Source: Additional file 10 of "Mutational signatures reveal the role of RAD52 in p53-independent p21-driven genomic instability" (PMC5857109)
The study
The authors use human cells lacking functional p53 in which the cell-cycle inhibitor p21 (WAF1/Cip1) can be switched on with doxycycline (Tet-ON), and ask how long-lasting p21 expression affects DNA repair. The two cell systems are Saos2 cancer cells and non-cancerous cells from a Li-Fraumeni syndrome patient.

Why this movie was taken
It is one of four live recordings of the repair protein Rad52 (Saos2 and Li-Fraumeni cells, each with p21 off or on). This one is a Li-Fraumeni cell with p21 induced (96 h according to the figure legend), transfected with YFP-Rad52. The single grey channel should be YFP-Rad52 fluorescence. A pulsed 355 nm laser was aimed at a line 8 µm long inside the nucleus to damage DNA. Single panel; the printed clock runs from 0 to 621 s over 208 frames, about 3 s apart. Whether 0 s is before or after the laser pulses is not stated. A scale bar is drawn but its length is not given.

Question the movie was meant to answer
Does the distribution of YFP-Rad52 in the nucleus change after laser irradiation, and if so where, when and for how long?

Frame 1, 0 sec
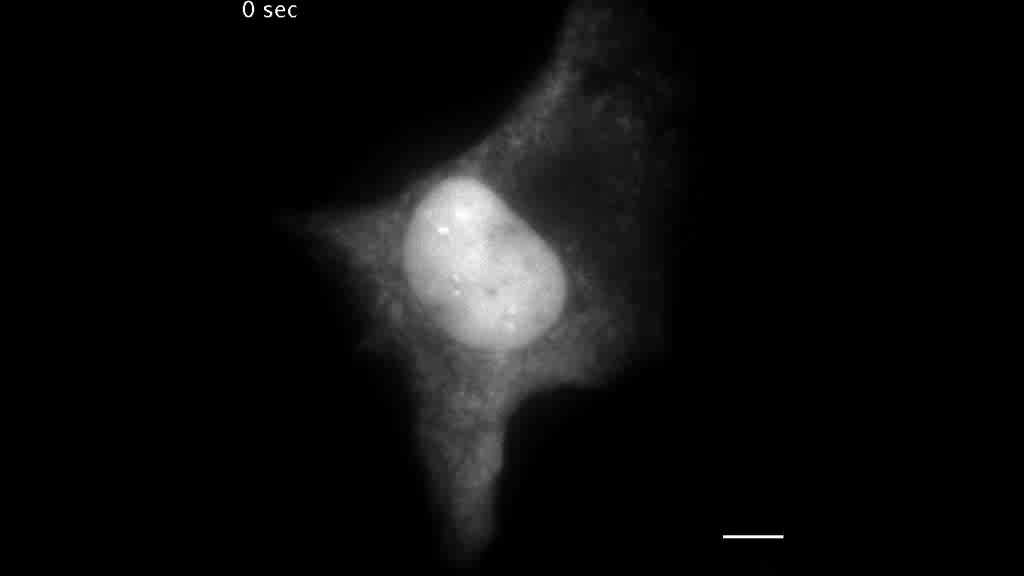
This Li-Fraumeni cell, which lacks working p53 and has made p21 for about 96 h, holds most of its YFP-Rad52 in the nucleus as a broad, apparently mobile pool, with no line of recruitment yet. From other work, Rad52 forms rings that bind single-stranded DNA, often coated by RPA, and anneal complementary strands. It thereby serves single-strand annealing and break-induced replication, routes that can lose sequence or introduce errors. p21 normally restrains CDKs and binds PCNA, so its prolonged presence could alter both the cell cycle and the choice of repair route.

The nucleus far outshines the cytoplasm, fitting import of Rad52 through its nuclear localisation signal; the faint cytoplasmic signal is probably unimported or newly made protein, plus some autofluorescence. A few small, bright Rad52 spots already stand out, one clearly stronger than the rest. They may be repair foci at spontaneous or replication-linked damage, but overexpressed protein can also cluster. Slightly dimmer patches are probably nucleoli or regions where Rad52 is sparser.

The 355 nm laser should create breaks along an 8 µm track. If Rad52 is recruited there, it should accumulate in a stripe as the surrounding pool supplies it. Because the timing of the pulses is unstated, this frame is either the undamaged baseline or a moment before detectable recruitment.

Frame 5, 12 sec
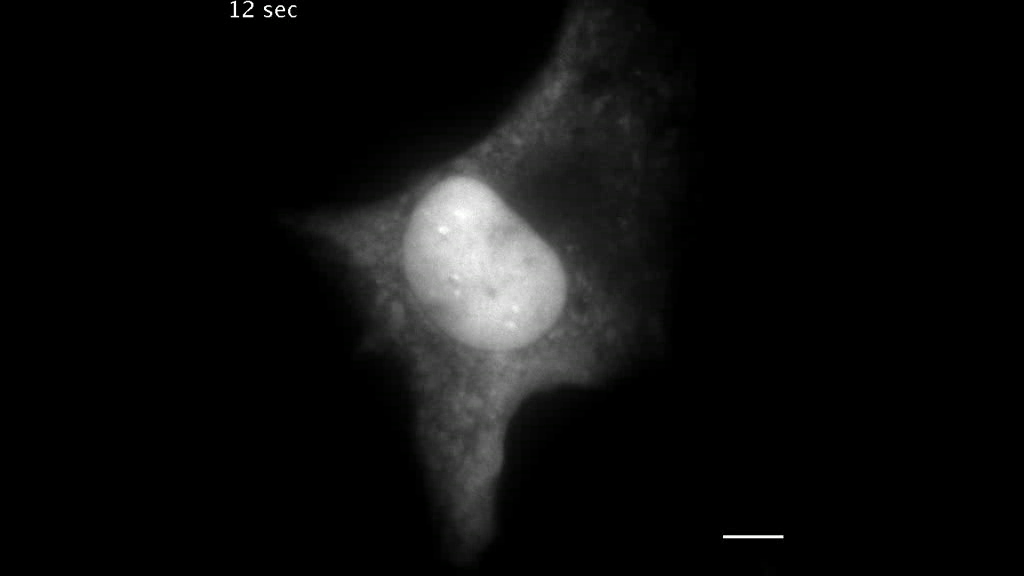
Rad52 has not visibly redistributed in these 12 seconds: the nucleus keeps its broad pool and no stripe has formed. The few Rad52 spots hold their places relative to one another and to the nuclear edge, and the pair near the lower end of the nucleus only looks sharper because the compression clears, so it is not new recruitment. Spots this steady are probably anchored to chromatin or are large, slow assemblies, which fits repair foci but does not exclude clusters of overexpressed protein. The small Rad52-poor patches also persist, so they are probably real compartments that contain less of the protein.

The missing stripe does not yet tell us whether the laser has fired. In other work, Rad52 usually gathers at breaks later than the earliest sensors such as PARP1, because it favours resected, RPA-coated single strands. The earlier description of the pool as mobile remains an inference, since an even signal cannot reveal exchange.

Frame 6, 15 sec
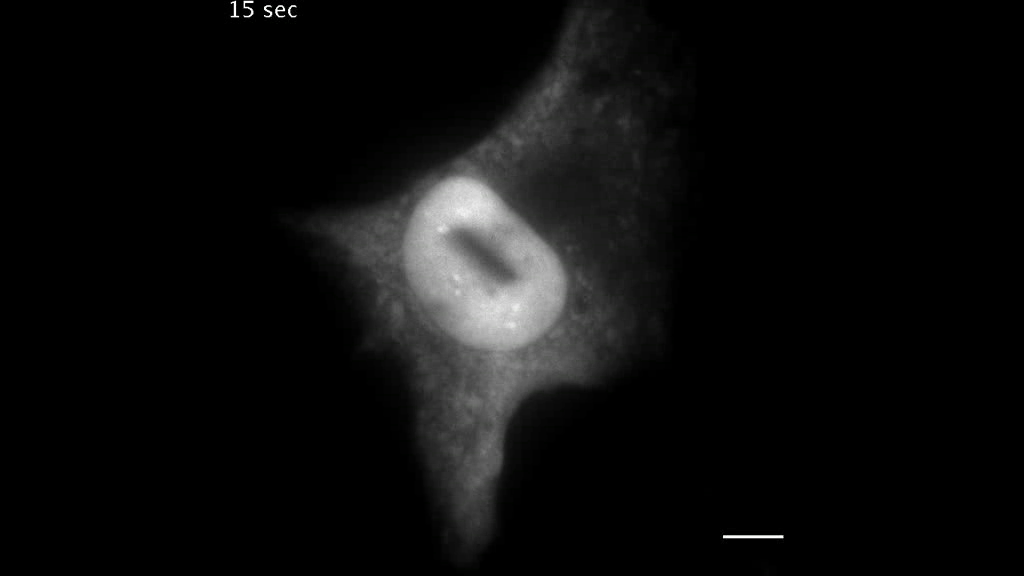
The laser has now struck the nucleus: between 12 and 15 s, a straight band of YFP-Rad52 signal disappears from the nuclear interior. The earlier frames, left undecided before, were therefore the undamaged baseline. The band most likely marks YFP bleached by the 355 nm pulses, so Rad52 itself may still be present but invisible. Real expulsion of the protein is less likely for so abrupt and sharply line-shaped a loss, and the signal displaced from the band is not found elsewhere in the nucleus.

The loss is graded: nucleoplasm just beside the band dims by about 10–20%, while the far ends of the nucleus lose only about 1%. That is what to expect if mobile Rad52 passing through the beam has begun carrying bleached molecules outward, although spread of the beam would also soften the edges. The existing Rad52 spots largely persist; the strongest, beside one end of the band, is weaker, probably from partial bleaching.

No recruitment is visible yet. Unbleached Rad52 diffusing in should refill the band toward its surroundings; only signal rising above them would clearly show accumulation at damage.

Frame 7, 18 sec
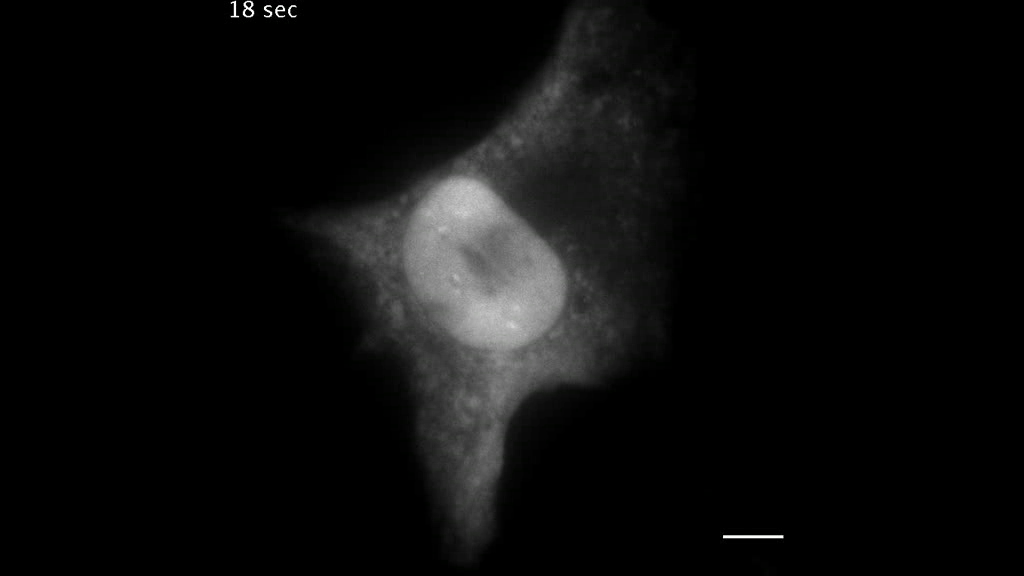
Unbleached YFP-Rad52 is flowing into the irradiated track and bleached molecules are spreading out: within about 3 s the sharp band gives way to a shallow, diffuse depression, while the surrounding nucleoplasm dims. This is the first direct evidence that much of the pool is mobile. It also favours bleaching over expulsion, since expelled fluorescent protein should have brightened the surroundings. Mixing alone should leave the nucleus's total signal unchanged, yet it drops by roughly another tenth of its starting value in this step. The pulses were therefore probably still bleaching passing Rad52 just after 15 s, so the strike has a start but not a sharp end.

Mixing is incomplete, as the nuclear ends remain brightest. The dimming reaches furthest toward the nearer, flatter nuclear edge, probably because little unbleached Rad52 lies on that side to replenish it. A darker remnant within the track, on nucleoplasm that was not dark before the strike, may mark slower exchange there.

The Rad52 spots keep their places but look fainter, including the one beside the track's end; exchange with the partly bleached pool could contribute. The track is still below its surroundings, so this is refilling, with no net recruitment visible yet.

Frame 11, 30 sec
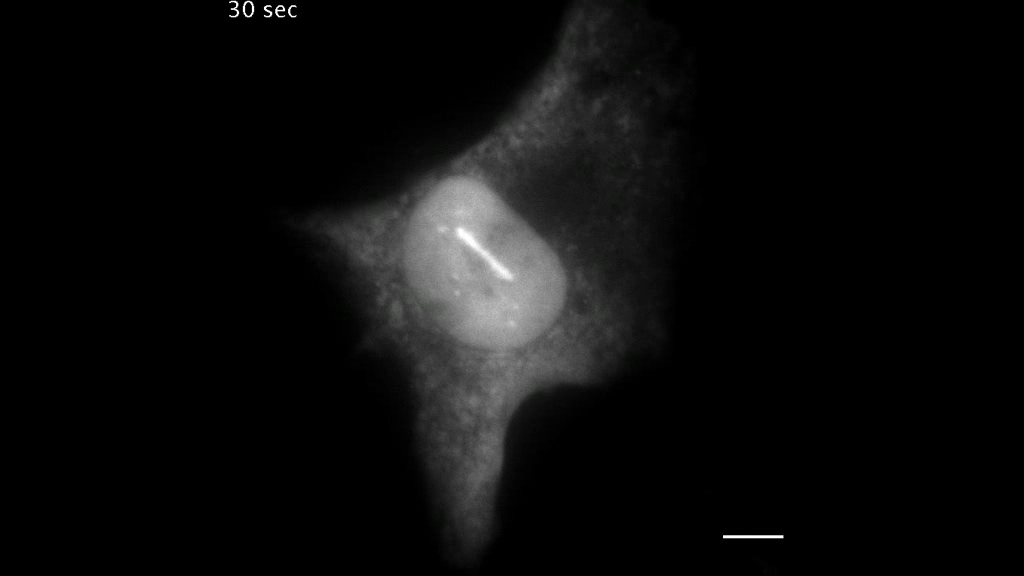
Rad52 is now being captured at the damage: within 3 s of the last note a thin line rises above the surrounding nucleoplasm, and by 30 s it is the brightest structure in the nucleus. Diffusion alone could only level the signal, so this is net accumulation. The line is straight and less than a third as wide as the bleached band was, so Rad52 is probably held on a narrow strip of damaged chromatin, with arrival outpacing release. It is still gaining at 30 s.

This start, 6 to 9 s after the strike began, is faster than my earlier remark implied; after ion irradiation, Rad52 foci took about ten minutes to hours to become visible (PMC3408406). Extensive end resection usually takes minutes, so early binding probably uses other features, such as single-stranded DNA made directly by dense laser damage, RNA–DNA hybrids or PARP-dependent signals.

The mobile pool evens out and its ends dim while the nucleus's total signal holds steady from 21 to 30 s, so the track gains about what the pool loses. The dark remnant beside the line is fading; the small dark spot farther below was there before the strike and persists. The older spots remain, so they are not visibly emptied to feed the track. Whether p21 affects this speed needs the p21-off cell.

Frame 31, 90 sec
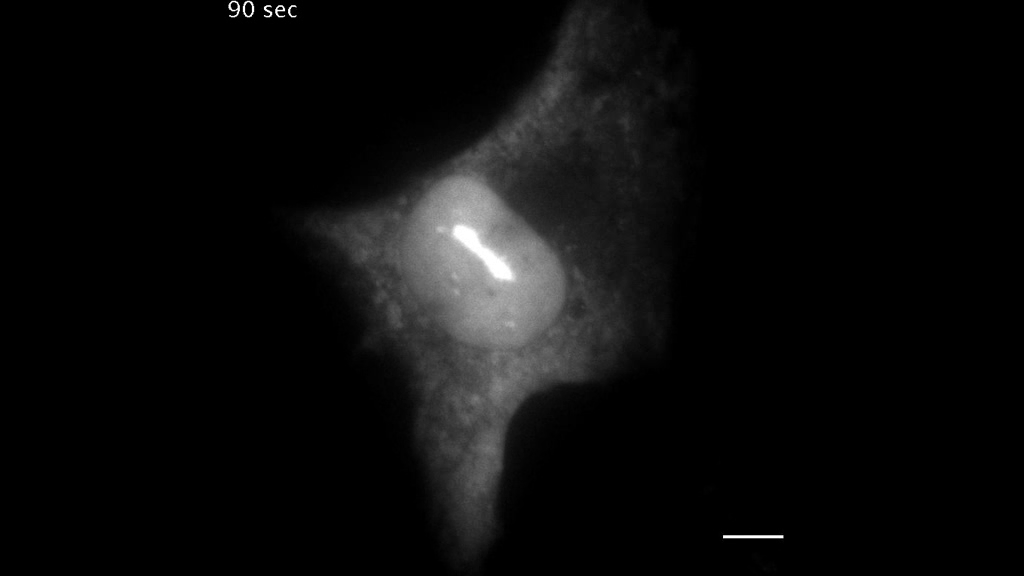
Rad52 keeps loading onto the damaged track, fast until about 50–60 s and then more slowly to about 80–90 s. The thin line becomes a thick band that stays on the same chromatin. Its centre is saturated from about 45 s, so the slowdown need not mean that binding has levelled off, and some of the widening may be dimmer flanks crossing the display limit. Real broadening is also plausible: in other cells, PARP-driven loosening of laser-damaged chromatin peaks about a minute after damage (PMC12276361), and repair signals spread along neighbouring chromatin.

Rad52 builds up unevenly, with the band thicker at both ends than in the middle. The ends probably received more laser dose or hold more accessible DNA.

The free nuclear pool falls by about 12% over this minute while the cytoplasmic signal falls by only about 3%. Capture by the track therefore probably takes most of that Rad52, with imaging bleaching a small share. Most older Rad52 spots hold on faintly, and the small dark spot below the track, already present before the strike, persists, so it is a Rad52-poor compartment rather than leftover bleaching.

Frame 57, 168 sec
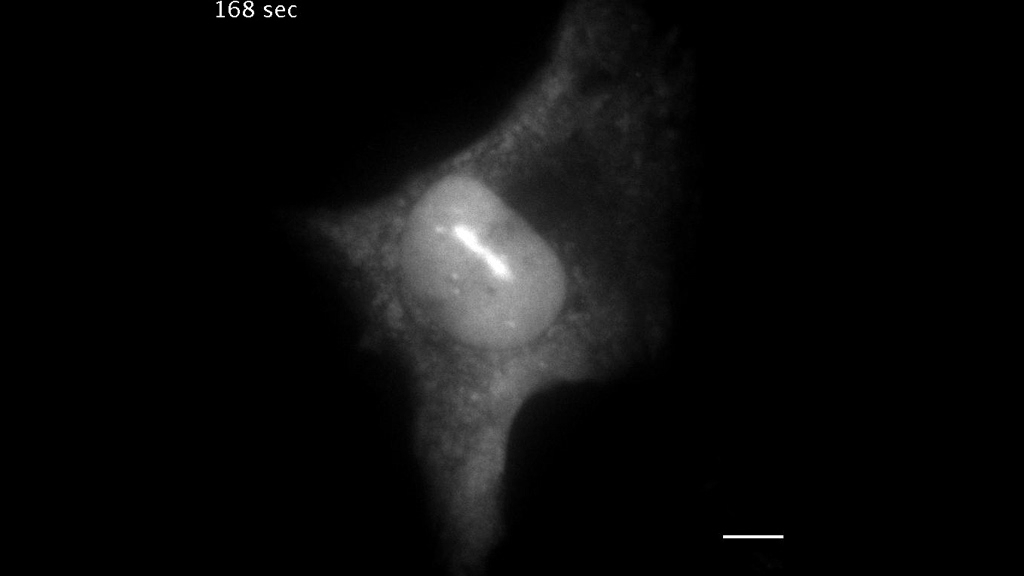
Rad52 is now leaving the damaged track faster than new molecules arrive. The band holds until about 120 s, then gradually loses signal: by 168 s its saturated core is thinner and its ends are softer. The middle and the end away from the older spot have thinned most, by about a third, while the end next to that spot has lost little. The free nuclear pool dims by only about 2% over the same period, so imaging bleaching alone is an unlikely cause, although returning Rad52 could hide some bleaching of the pool.

This early wave of binding is therefore partly transient. Its substrate may be short-lived: in other cells, the PAR made at laser damage is an early, acute peak (PMC12276361), and RPA or Rad51 could also displace Rad52. Net release does not show that the breaks are repaired.

The reversible narrowing suggests that much of the earlier widening was flank signal crossing the display limit, though recompacting chromatin could contribute. The older Rad52 spots and the small Rad52-poor spot below the track remain in place, so the loss is largely specific to the track.

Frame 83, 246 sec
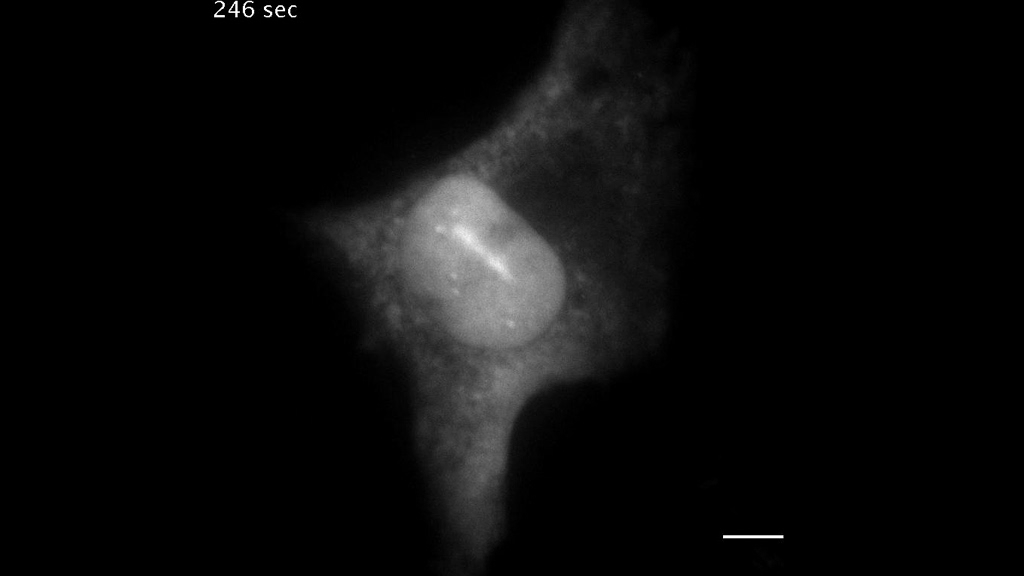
Rad52 continues to leave the track, which by nearly four minutes after the strike stands only about 40% above its immediate surroundings. The decline is steady across the interval, and with the saturated core gone by about 230 s, the loss from the centre is now directly visible; because the peak was clipped, the fraction lost cannot be given exactly. The track still holds about as much contrast as it did at 27 s on the way up, so Rad52 remains bound or keeps rebinding. Both heavily loaded halves still outshine the middle, so the early pattern of loading survives while the whole track empties.

The free pool stays about as bright, again arguing against general bleaching and fitting release back into the nucleoplasm. Sites may be lost through PAR removal, processing of the DNA or replacement by other factors; completed repair is not shown.

Several older spots look crisper, and a faint one above the track, present before the strike, is easier to see. Released Rad52 could feed them, but a slight focus shift is as likely. The small dark spot below the track has nearly vanished, which also fits such a shift, or exchange of Rad52 into that compartment.

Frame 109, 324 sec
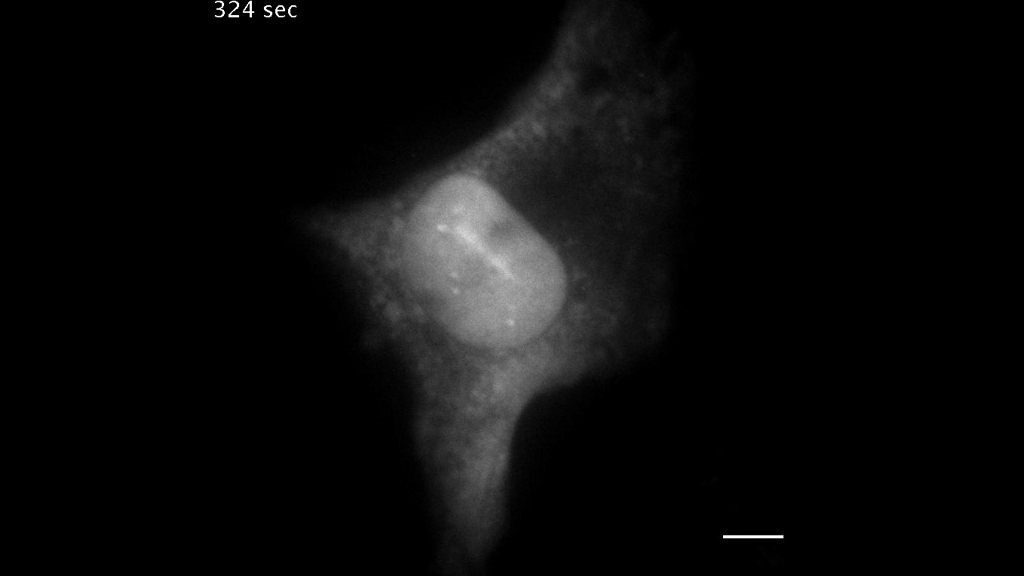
Rad52 keeps leaving the laser track, which by 324 s is a faint, thin line about 25% above its surroundings. Most of the visible fading comes before about 285 s and the later loss is gentler, as expected when a shrinking bound population dissociates; a small, longer-lived fraction at persistent lesions is also possible. The spots beside the track and elsewhere stay sharp while the line fades, so defocus is an unlikely cause, and the pool's nearly steady brightness again argues against general bleaching.

The older spot next to the track's end now rivals the line. Rad52 is therefore retained more stably there, whether at long-lived repair intermediates or in overexpression clusters, than at most of the laser-induced sites. Loss from the track still cannot distinguish completed repair from a handover to other factors.

The small dark spot below the track has not returned. Instead a broader, rounded Rad52-poor area is emerging between the line and the neighbouring pair of spots, where the bleached nucleoplasm refilled most slowly after the strike but where Rad52 was not sparse beforehand. A nucleolus drifting into focus is likely; local loss of Rad52 is possible, and the fading glow of the track may also have uncovered it.

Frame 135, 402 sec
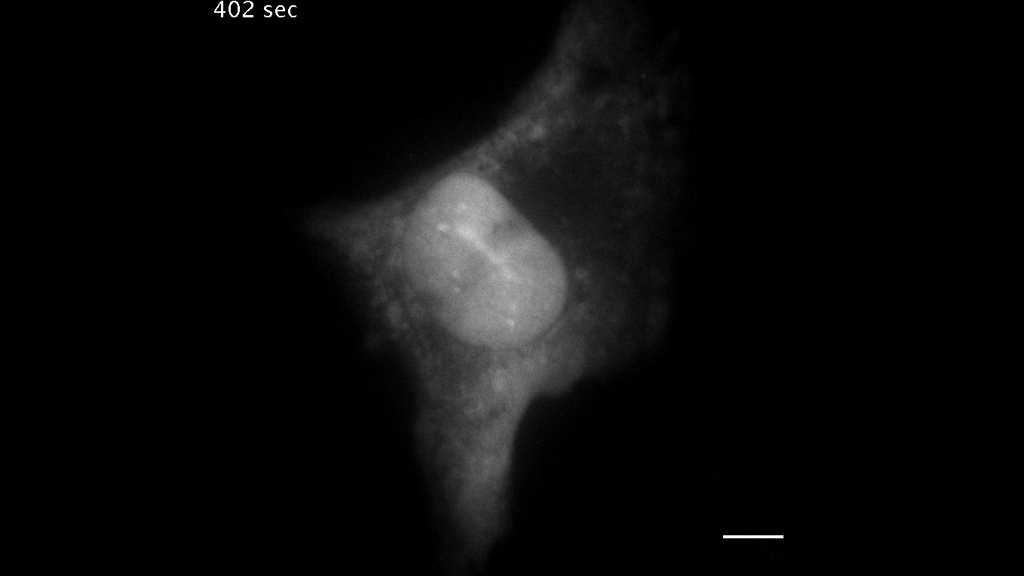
Rad52 is still leaving the laser track, but slowly: over these 78 s the line loses a little more contrast, from about 25% to about 22% above its surroundings, and still stands out about six and a half minutes after the strike. A slowing loss fits either the tail of one dissociating population or a small, longer-lived fraction at lesions still being processed; these frames cannot separate them. Steady signal also need not mean steady molecules, since Rad52 may keep exchanging at the remaining sites.

The remaining Rad52 is uneven, with the half of the track nearest the older spot brighter and broader than the far half, where one stretch is merging with the nucleoplasm. More damage or slower processing there could explain this, though a slight tilt or focus difference could contribute.

The free pool and older spots change little. The Rad52-poor patch between the track and the flat nuclear edge was already visible before the strike, so it is probably a stable compartment, perhaps a nucleolus. The rounded area on the other side of the track grows slightly clearer but was not seen before the strike, so its stability is unproven. No second wave of recruitment is visible.

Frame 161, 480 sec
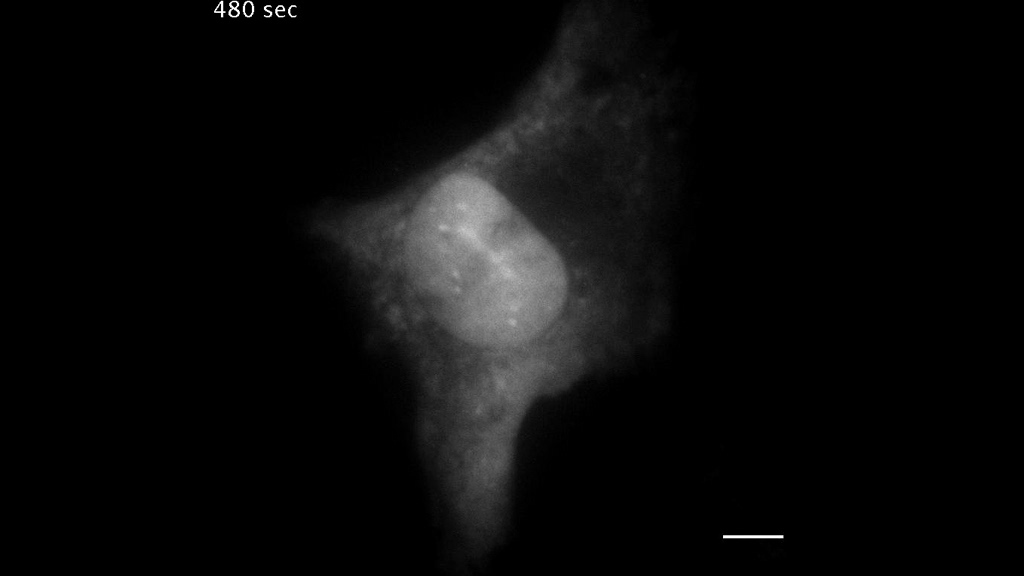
Rad52 has stopped draining measurably from the laser track: from 402 to 480 s, nearly eight minutes after the strike, the line keeps the same contrast, about 22% above its surroundings. What remains is held unevenly, in a broad patch near the older spot and smaller ones at mid-track and toward the far end. The patches probably mark stretches of chromatin where lesions last longer or were denser, while Rad52 is nearly gone from the stretches between. Damaged sites could also be gathering into clusters, but no patch moves toward another, so uneven retention is the simpler reading.

The far end regains a little contrast, so the difference I drew between the two halves at 402 s was probably partly a focus effect.

The free pool dims by about 5%, and the cytoplasm by a similar amount. A loss shared by both compartments fits slow bleaching by imaging or a small focus change, not new capture by the track. The older spots keep their contrast, and the rounded Rad52-poor area is a little clearer. Rad52 has not visibly matured into new, bright repair foci on the track.

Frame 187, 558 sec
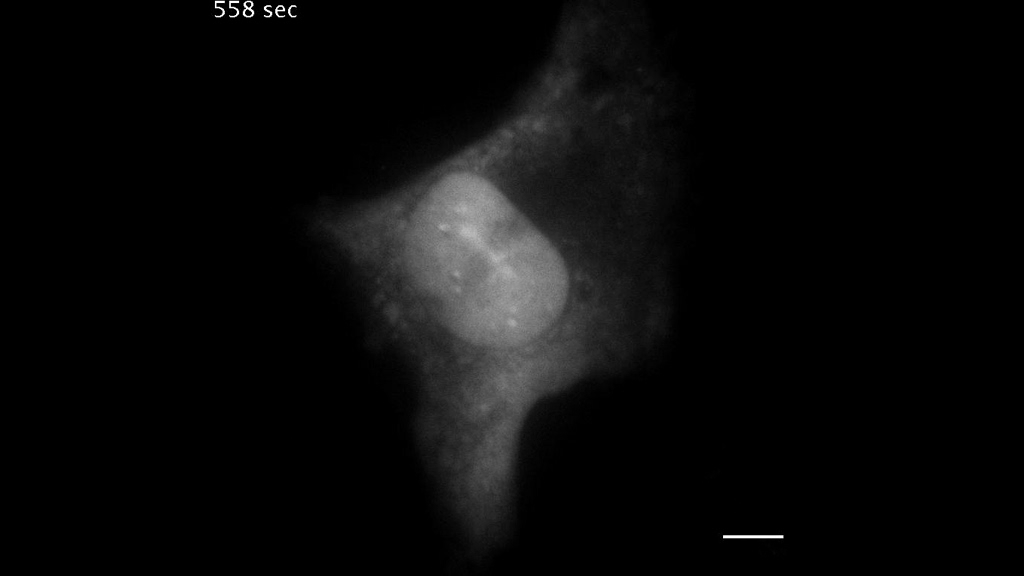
Rad52 release and binding on the track are now close to balance: about nine minutes after the strike, a small fraction still marks the same stretches of damaged chromatin with undiminished contrast. The broad patch near the older spot and the smaller one at mid-track keep their places, and the mid-track patch even stands out slightly more. This persistence makes a slowly released or continually rebinding fraction at lasting lesions more likely than the tail of one uniformly dissociating population, though a very slow tail remains possible. The patches neither converge nor sharpen into compact foci, which again favours uneven retention over clustering of damaged sites.

The rounded Rad52-poor area beside the track stands out more clearly, while the spots beside it change relative sharpness. A small focus shift probably explains both, and a nucleolus would fit the rounded outline; but the area was not visible before the strike, so a real local loss of Rad52 is not excluded.

The nuclear pool dims by a few per cent and the cytoplasm by about 8%, again as slow bleaching, focus or a change in cell shape would cause. The nucleus has not returned to its pre-damage pattern.

